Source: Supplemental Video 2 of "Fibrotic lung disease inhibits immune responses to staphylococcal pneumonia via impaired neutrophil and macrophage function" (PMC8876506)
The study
The authors give C57BL/6J mice bleomycin to cause lung fibrosis, or saline as control, and ask how innate immune cells from these mice behave, including in response to the bacterium MRSA.

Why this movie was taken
It is part of an under-agarose chemotaxis assay. Neutrophils isolated from the bone marrow of bleomycin-treated mice (21 days after treatment) were stained with CellTracker Red, a dye that labels whole cells (shown here in grey), and loaded into a well cut in an agarose pad. Another well holds 100 nM WKYMVm, a formyl peptide receptor agonist. This movie shows the front side of the cell well, facing WKYMVm; the cell well is presumably at the left and the WKYMVm source to the right, though no label says so. Companion movies show saline-mouse cells and the back sides of the wells. Single fluorescence panel, Zeiss Colibri, 10x objective, 20 s intervals for 3 h; some frames in the file may be duplicates. Scale bar 200 µm.

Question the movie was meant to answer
Do neutrophils from bleomycin-treated mice leave the well, and if so how many, in which direction and how far?

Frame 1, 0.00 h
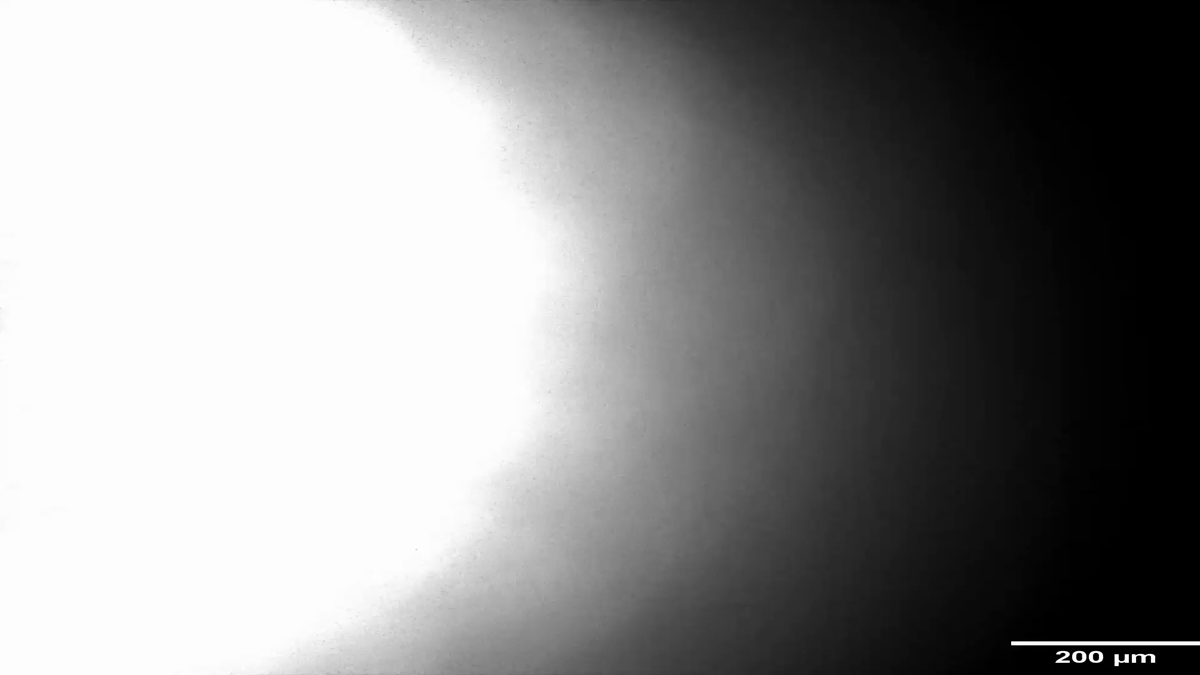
Neutrophils from the bone marrow of a bleomycin-treated mouse are packed in the well, and none has visibly crawled out yet. The CellTracker-loaded mass saturates the detector, so individual cells inside it cannot be resolved. Its curved border marks where the signal stops saturating, which may lie well outside the true well wall facing the presumed WKYMVm source. No distinct cell bodies appear in the agarose-covered zone beyond, even in the close-up of the far side. The smooth halo fading over several hundred micrometres is most likely out-of-focus light from the crowded well, perhaps with some released dye, not migrating cells, though it could hide a few dim ones near the rim.

To leave, a neutrophil must squeeze between the agarose and the surface beneath it. WKYMVm diffuses through the gel and should form a gradient, which the cells read with formyl peptide receptors. From other work, these Gi-coupled receptors drive Rac-dependent actin assembly at the front while RhoA and myosin contract the rear, and human neutrophils under agarose crawl at around 10-20 µm per minute (PMC5460230). Three hours is therefore ample to cross this field. The test is whether marrow neutrophils, 21 days after lung injury, respond normally, weakly or in a primed way. The saline companion movie is needed to judge that, and the back-side view to separate directed from random exit.

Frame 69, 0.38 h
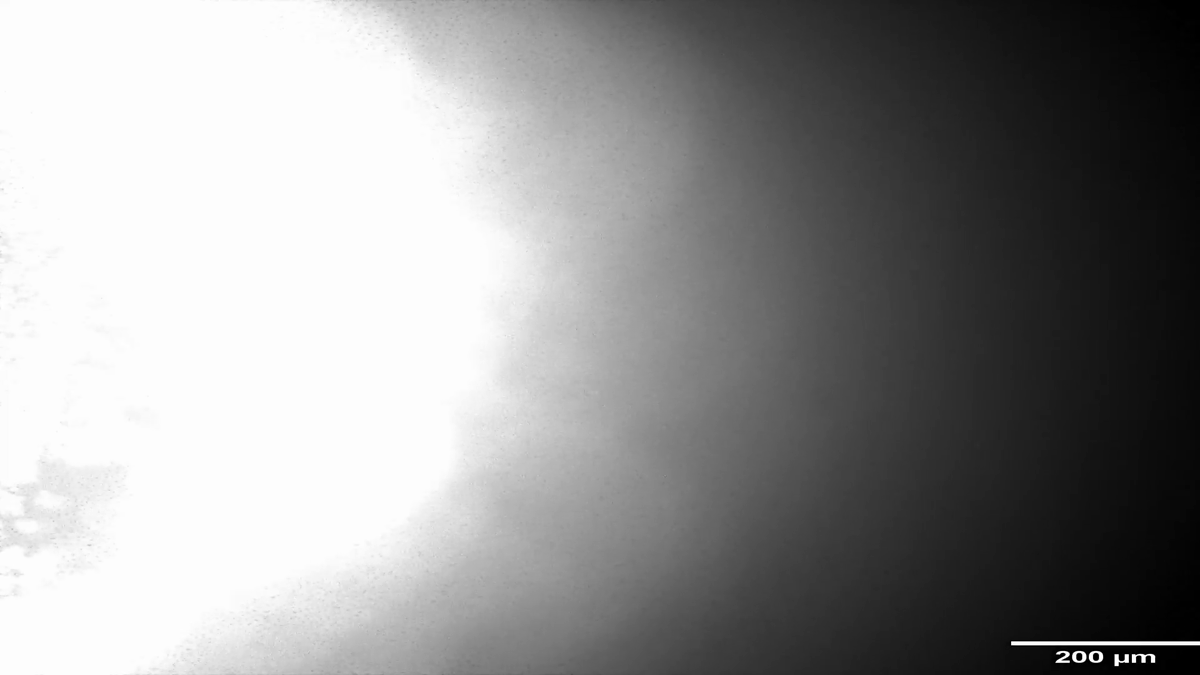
After about 23 minutes, no neutrophil has visibly crawled into the agarose-covered zone. At typical speeds, a responding cell could already have gone about 200 µm, but the WKYMVm gradient may still be forming and dim cells near the rim could be hidden.

The change is within the well and its haze. The saturated zone draws back about 55 µm along the attractant-facing front and farther on the lower flank, and a less saturated patch with bright clumps opens deeper in the mass. The neutrophils are probably settling, spreading or clumping. Active aggregation is possible, but single cells cannot be followed. The retreating edge is not evidence of cells moving away from WKYMVm. Meanwhile the haze fades next to the mass and brightens steadily toward the far side. Bleaching alone cannot do that; dye escaping from the neutrophils and spreading through the gel probably can, although changing scatter remains possible.

Because the border moves, it is an intensity limit rather than the well wall.

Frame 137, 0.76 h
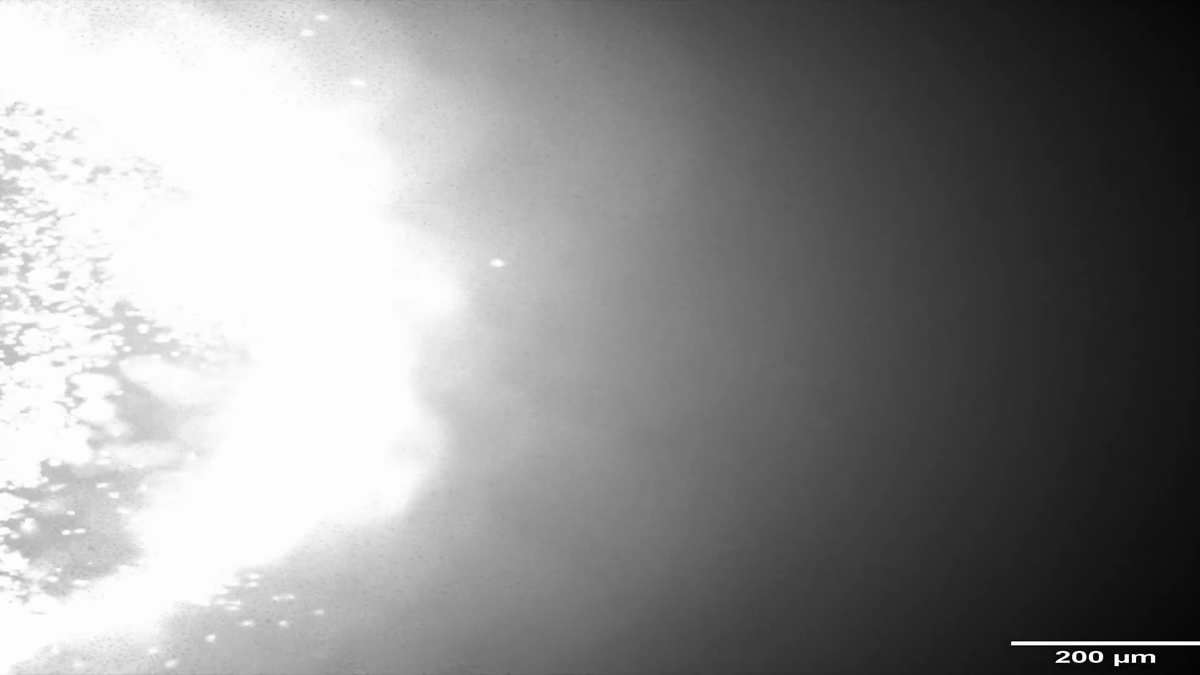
The first neutrophils are now separating from the packed mass, roughly 35 minutes in. One appears beside it on the lower flank, many more join it there, and a few emerge on the upper flank and front. By 0.76 h some 15-20 stand clear of the dense mass. The front cell is crawling: over four minutes it goes about 25 µm outward and nearly as far sideways, near 8 µm per minute (the picture is compressed sideways to the outward axis, so sideways travel is larger than it looks). Several lower-flank cells crawl too: four cover roughly 60-130 µm within about 12 minutes, mainly toward the presumed WKYMVm side. Fading glare therefore reveals some neutrophils but does not explain this group. They are probably answering WKYMVm through formyl peptide receptors, though so few tracks cannot separate chemotaxis from random motility.

Deeper in the mass, a widening area resolves into single cells and clumps separated by gaps. Settling, thinning or clustering of neutrophils could each explain this. The bright border retreats about another 70-90 µm even as cells appear beyond it, supporting the view that it is an intensity limit.

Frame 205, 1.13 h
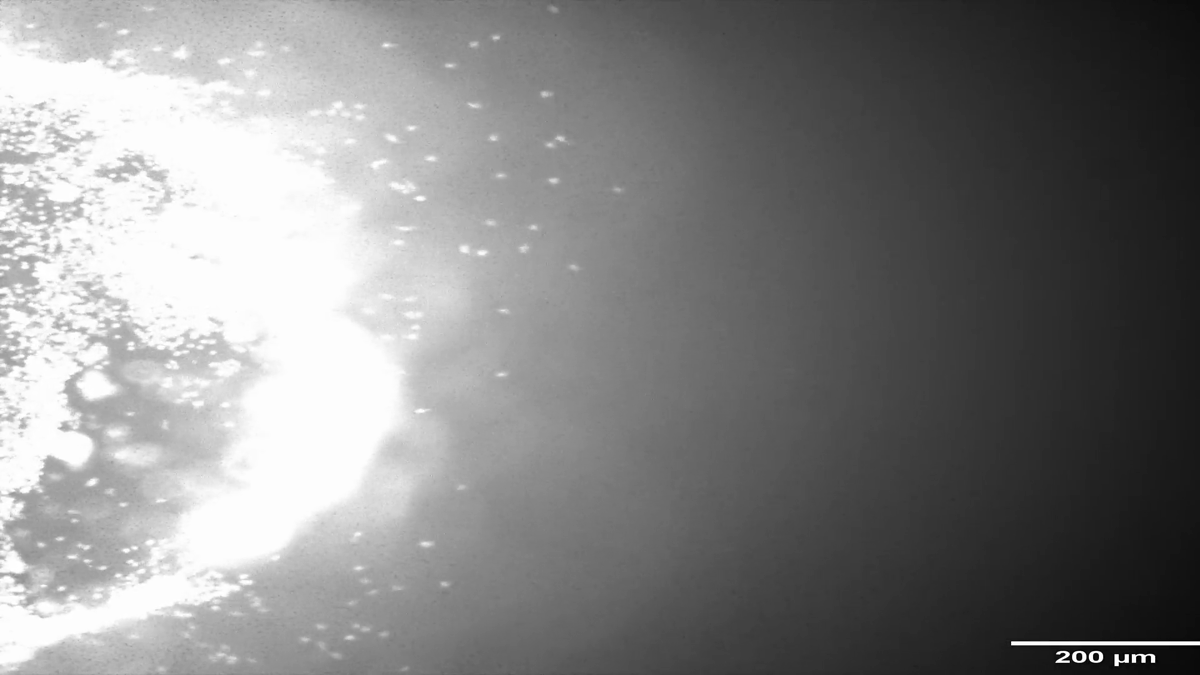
Neutrophils are now leaving the well in numbers: roughly 70-80 stand well clear of the dense mass, against about 15 before. Many occupy ground that was empty and dim enough to show them earlier, and followed cells travel at about 9 µm per minute on average, so crawling, not just fading glare, accounts for the spread.

Most form a loose fan from the upper front. The earlier lead cell gains some 40 µm toward the WKYMVm side in four minutes, then runs about 100 µm sideways at a similar speed. The foremost position stalls before advancing late, ending about 130 µm farther out, with the far half still empty. Despite this wandering the population is steered: cells on both flanks drift toward the presumed source at 4-5 µm per minute with almost no mean movement away from the well's midline. Radial dispersal from a crowded well should push the flanks diagonally apart, so this favours chemotaxis in a still-building gradient.

Inside the well, gaps widen and more single cells and clumps resolve, while a dense crescent persists at the lower front. Emigration may contribute, but settling and clumping remain possible.

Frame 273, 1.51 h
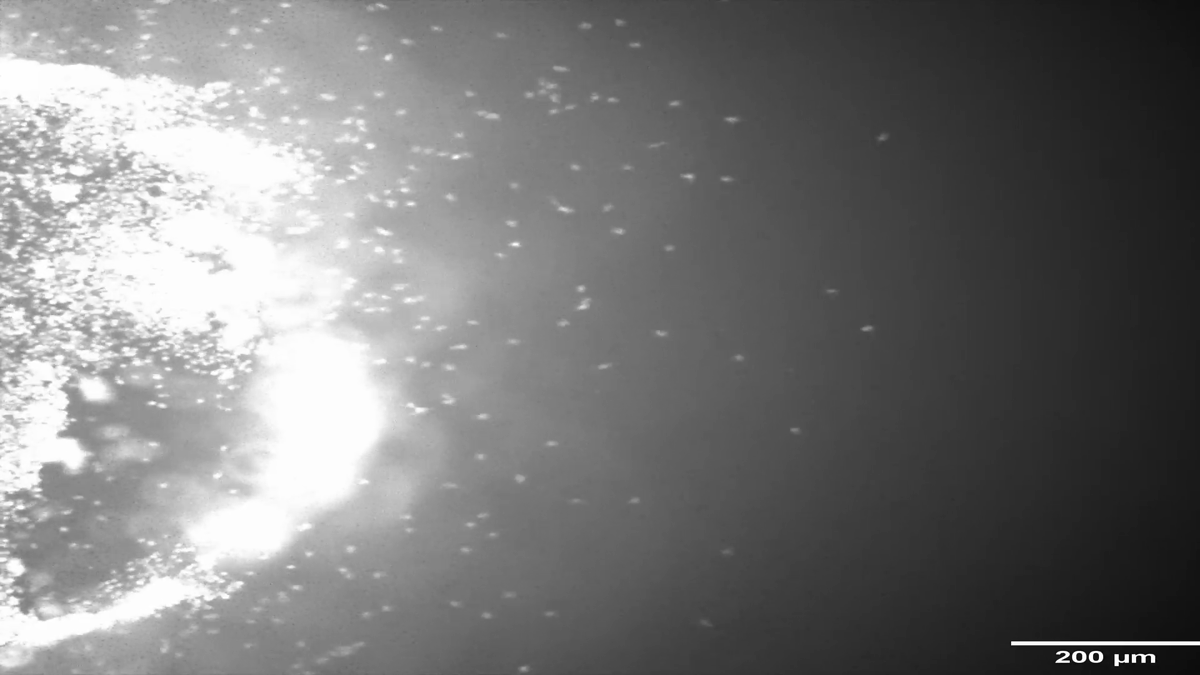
The neutrophils have moved from emergence to a sustained outward run: roughly 150 now stand well clear of the mass, about double the earlier number, and the front has advanced some 280 µm. Those out in the open gel crawl fastest, averaging 13-14 µm per minute and gaining nearly 8 µm of it outward. Progress is uneven. The foremost position stalls near 1.3 h, then jumps; the two leading cells run at about 18 µm per minute over the last eight minutes.

Direction is now better supported. On the lower flank, several cells travel 180-350 µm nearly parallel to the axis toward the presumed WKYMVm side, and that flank as a whole drifts about 5 µm per minute that way with no mean sideways spread, rather than fanning away from the well centre. The lower front, nearly empty before, also fills. This argues for chemotaxis through formyl peptide receptors, probably as the gradient steepens, although the back-side view is still needed to show that exit depends on the source.

The mass keeps thinning into single cells along its upper front, where more emigrants appear, so departure probably contributes. The dense crescent shrinks slightly but persists, so many neutrophils remain behind.

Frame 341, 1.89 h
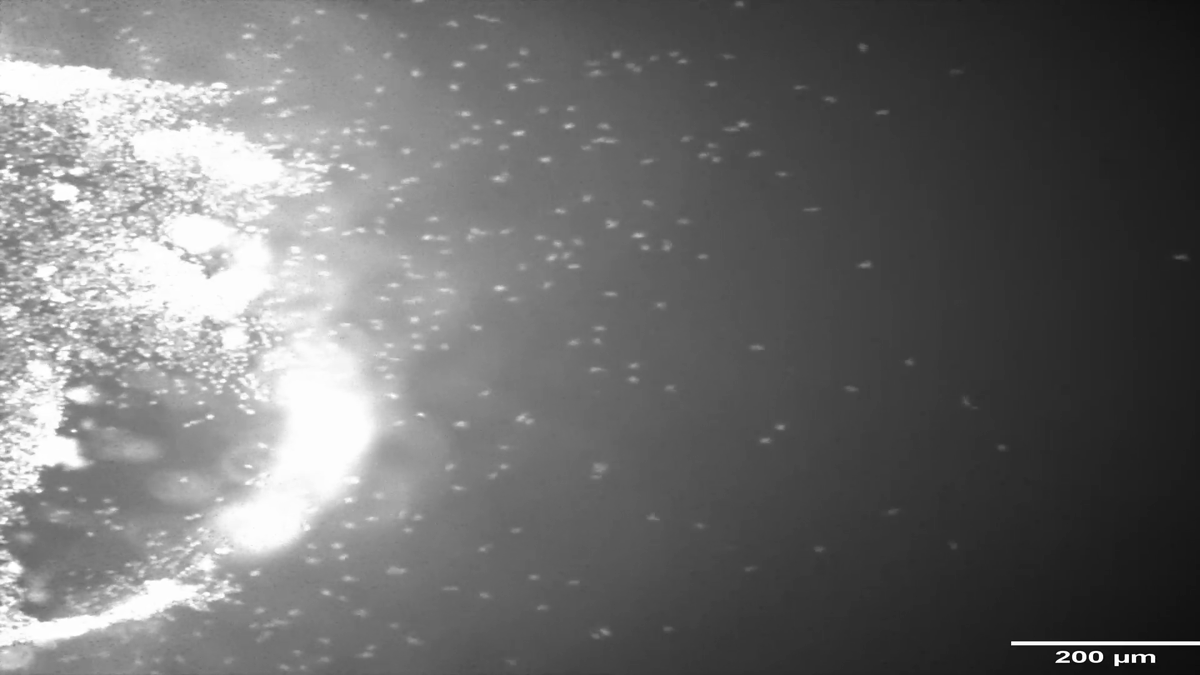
The neutrophils are now spreading deep into the attractant-side zone. About 200 stand well clear of the mass, against about 150 before, and past mid-field they rise from about 22 to 54, so outward travel is growing faster than the total. The isolated leader gains about 320 µm in 23 minutes. It runs, turns sideways near 1.7 h with almost no outward gain, then covers about 160 µm in the last eight minutes, near 20 µm per minute. Such pauses and re-aimed runs probably reflect a front of Rac-driven actin collapsing and reforming while formyl peptide receptor input keeps biasing its direction. Another early front-runner, on the upper side, drifts about 100 µm sideways, so the bias is not uniform.

The first loss of drive also shows: cells in the open gel slow from about 13-14 to 10-12 µm per minute, and their mean outward drift falls from nearly 8 to 4-6. The lower front still fills out, and both flanks keep moving mainly toward the source side, so steering persists. Within the well, the crescent narrows and more single cells resolve around it, consistent with emigration or loosening, yet most neutrophils apparently remain behind.

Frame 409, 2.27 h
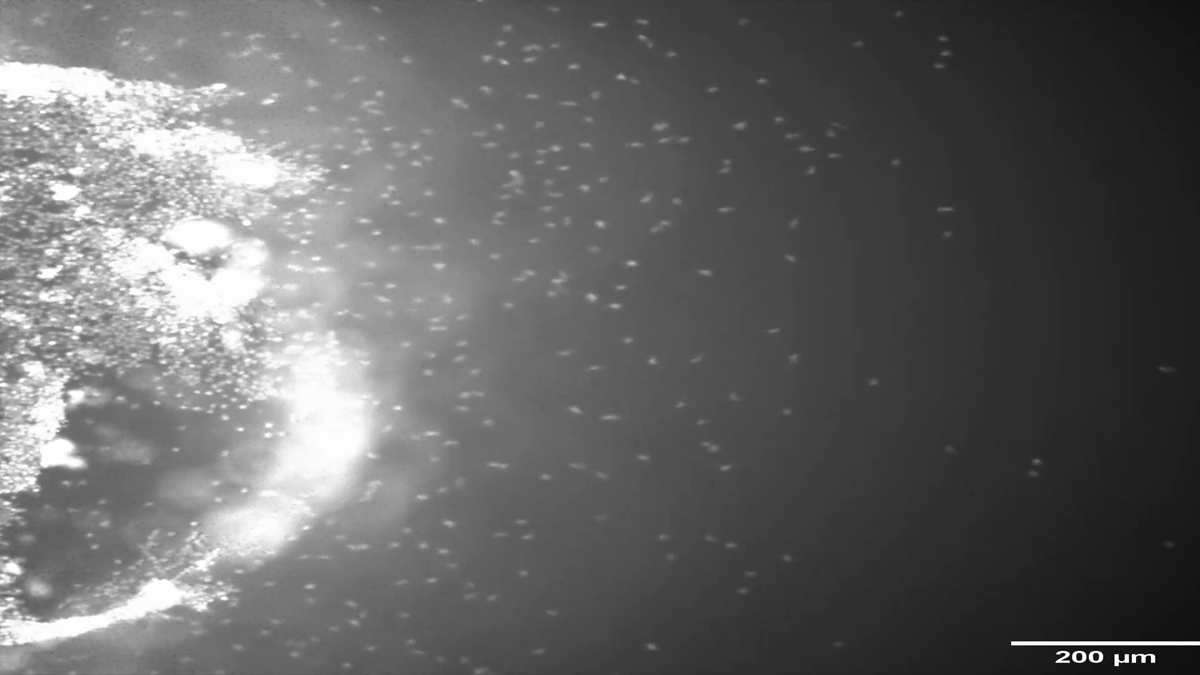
The neutrophils keep streaming out but are losing speed and direction. Those in the open gel slow from about 10 to 7-8 µm per minute, and their mean outward drift roughly halves to about 2. About 75 are past mid-field against nearly 60 before, with new arrivals on the upper and lower front, so the advance fills in more than it extends. The leader near the far edge pauses, slips back about 50 µm, turns sideways, then runs outward again and leaves the field at 2.09 h, about 840 µm beyond the well rim, so the front can no longer be measured from the foremost cell. Another cell runs outward about 180 µm in 15 minutes, near 12 µm per minute. Some neutrophils therefore stay fast and steered after two hours while the average declines, which could reflect a flattening WKYMVm gradient, formyl peptide receptor desensitization, fatigue or light damage.

The dense crescent dims steadily and breaks up at its upper end, and single neutrophils resolve along its inner side. Emigration may be drawing on this reserve, but cells could also be loosening or settling, and many inside move little overall.

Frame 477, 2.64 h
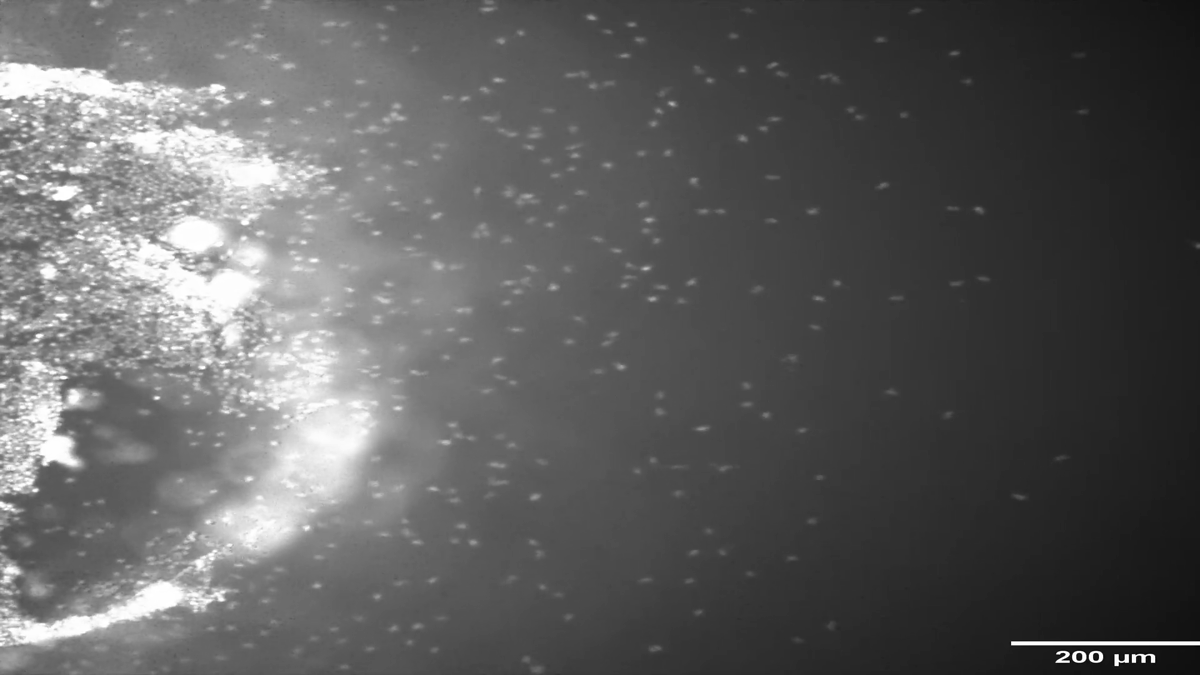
The neutrophils keep recruiting from behind, but their motility is fading everywhere. Cells in the open gel fall from about 8 to about 4-5 µm per minute, with only 1-2 µm of that outward, and about a quarter now barely move. Flank cells nearest the well slow just as markedly, so a change confined to the outer front, such as a locally high or flat WKYMVm signal, cannot be the whole cause. A gradient decaying throughout, receptor desensitization, fatigue or light damage would each fit.

About 95 are past mid-field, against roughly 75 before, and the middle of the field fills across its width. Two front-runners leave at the far edge by about 2.35 h; thereafter only about a dozen cells occupy the outermost zone. There, a lower-front pair shuffles back and forth, one of them sliding some 65 µm sideways, with almost no net outward gain, and an upper-front cell advances about 30 µm by 2.4 h, then idles.

Inside the well, the upper end of the dense crescent steadily breaks into resolvable single neutrophils, shortening it by roughly 100 µm, and clumps above it shrink. Many of these cells remain where they resolve, so loosening or thinning accounts for much of this. Even now, most neutrophils have not left.

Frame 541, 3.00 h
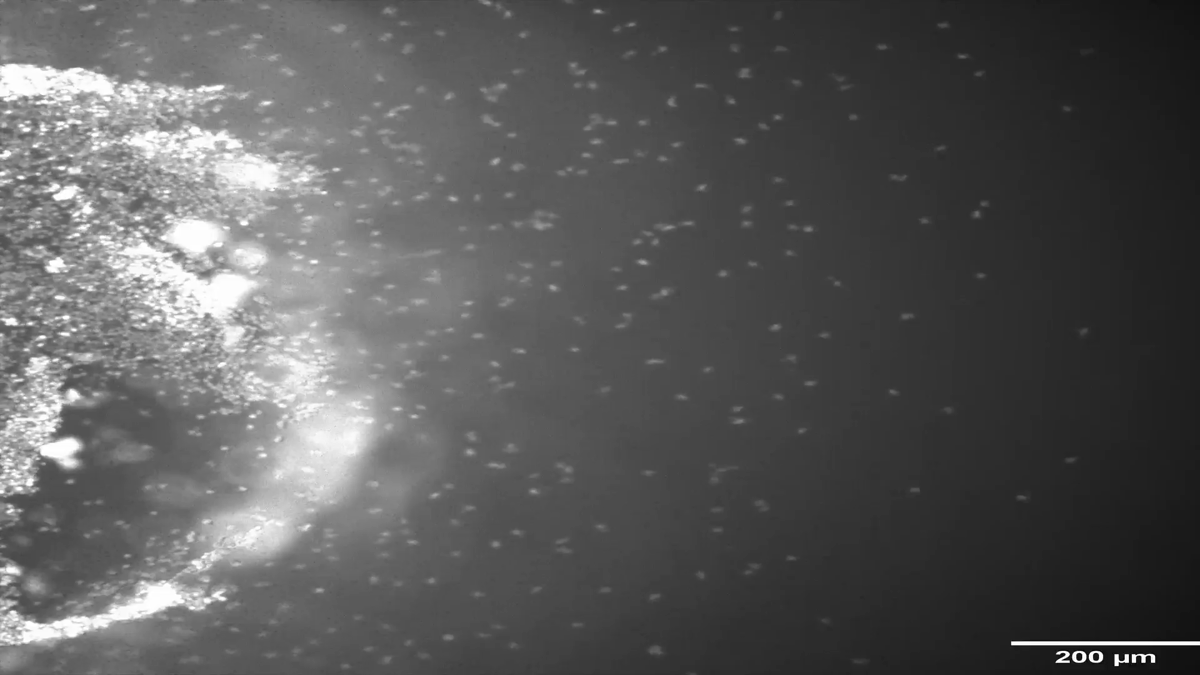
Neutrophil dispersal is stopping: about 95-100 cells are past mid-field, essentially as before, and about 15 hold the outermost zone. The plateau follows from lost motility. Cells in the open gel now crawl at only about 3 µm per minute, some 40% barely move, and mean outward drift is near 0.5 µm per minute. No cell is seen leaving at the far edge, so losses there do not hold the count steady. Formyl peptide receptor desensitization, a flattening WKYMVm gradient, fatigue or light damage could each cause this.

Outer behaviour is still mixed. One cell on the central front gains about 140 µm outward, fastest before 2.82 h, then slows and veers sideways. A neighbour moves some 60 µm back toward the well late on, while several others, including the lower-front pair, finish nearly where they began.

Inside the well, the crescent dims slightly while large clumps and most single cells barely shift. Over three hours, then, a responsive minority left, moving mainly toward the presumed source side, with leaders reaching the field edge about 850 µm beyond the well rim. That is consistent with chemotaxis, but attributing it to WKYMVm needs the back-side view, and any bleomycin effect needs the saline cells.

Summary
Neutrophils leave the well by squeezing between the agarose and the surface below. WKYMVm should diffuse toward them and, from other work, bias Rac-driven actin protrusion through formyl peptide receptors while myosin contracts the rear. At 0 h the cells form a saturated mass and none has visibly emerged. Some 15-20 stand clear by 0.76 h, 70-80 by 1.13 h, about 150 by 1.51 h and about 200 by 1.89 h. Emigrants in the open gel crawl at 13-14 µm per minute until about 1.5 h, with individual runs near 20, broken by stalls and sideways turns. Human neutrophils under agarose move similarly, at 10-20 µm per minute (PMC5460230). They then slow steadily, to about 8 µm per minute after 2 h and 3 by the end, and outward drift falls from nearly 8 to about 0.5 µm per minute. Cells past mid-field rise from 54 at 1.89 h to about 95 by 2.64 h, then plateau. Meanwhile the mass loosens into single cells and clumps, and its dense lower-front crescent dims. Emigration probably contributes, but settling, loosening and bleaching may too. Most neutrophils apparently remain behind.

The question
Neutrophils from a bleomycin-treated mouse do leave: none visibly at 0 h, 15-20 at 0.76 h, about 150 at 1.51 h and 230-330 by 2.27-3.00 h, depending on how close to the rim one counts. Glare hides cells near the rim, and at least three left at the far edge, about 850 µm beyond the well rim. Direction is supported twice. Within this movie, cells on both flanks drift toward the presumed source side rather than fanning out. In the back-side companion of bleomycin-mouse cells, only a few cells lie just outside the mass by 3 h and none is seen crawling deep into the gel. The assay therefore shows chemotaxis. In the saline front-side companion, cells emerge earlier and go in greater number: about 160 against 22 lie some 200 µm or more beyond the rim at 1.51 h, and about 260 against 96 at 3 h. This suggests weaker or delayed emigration after bleomycin, but it compares one field each, with unmatched loading and well outline.

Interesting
1. Nearly all emigrants lose speed after about 1.5 h, near the well as well as far out. Saline-mouse cells slow too, and sooner, so this is not peculiar to bleomycin. It could mean a decaying gradient, receptor desensitization, fatigue or light damage. I am confident of the slowing, but not its cause. Image a fluorescent tracer of similar size to WKYMVm, add fresh attractant late, and repeat with sparser illumination.

2. Only a minority visibly emigrates. The rest could be unresponsive, immature, damaged or simply trapped in the pile. I am fairly confident most stay, but not why. Recover both groups from bleomycin and saline mice and compare viability, maturity markers and formyl peptide receptor levels; repeat at lower, matched loading density.

3. Large clumps persist in the well to 3.00 h and barely move. They might be integrin- or leukotriene B4-driven clusters, extracellular DNA aggregates or isolation debris. The clumps are clear, but active clustering is speculative. Test with DNA and viability dyes, DNase, leukotriene B4 receptor or integrin blockade, and wells without WKYMVm.

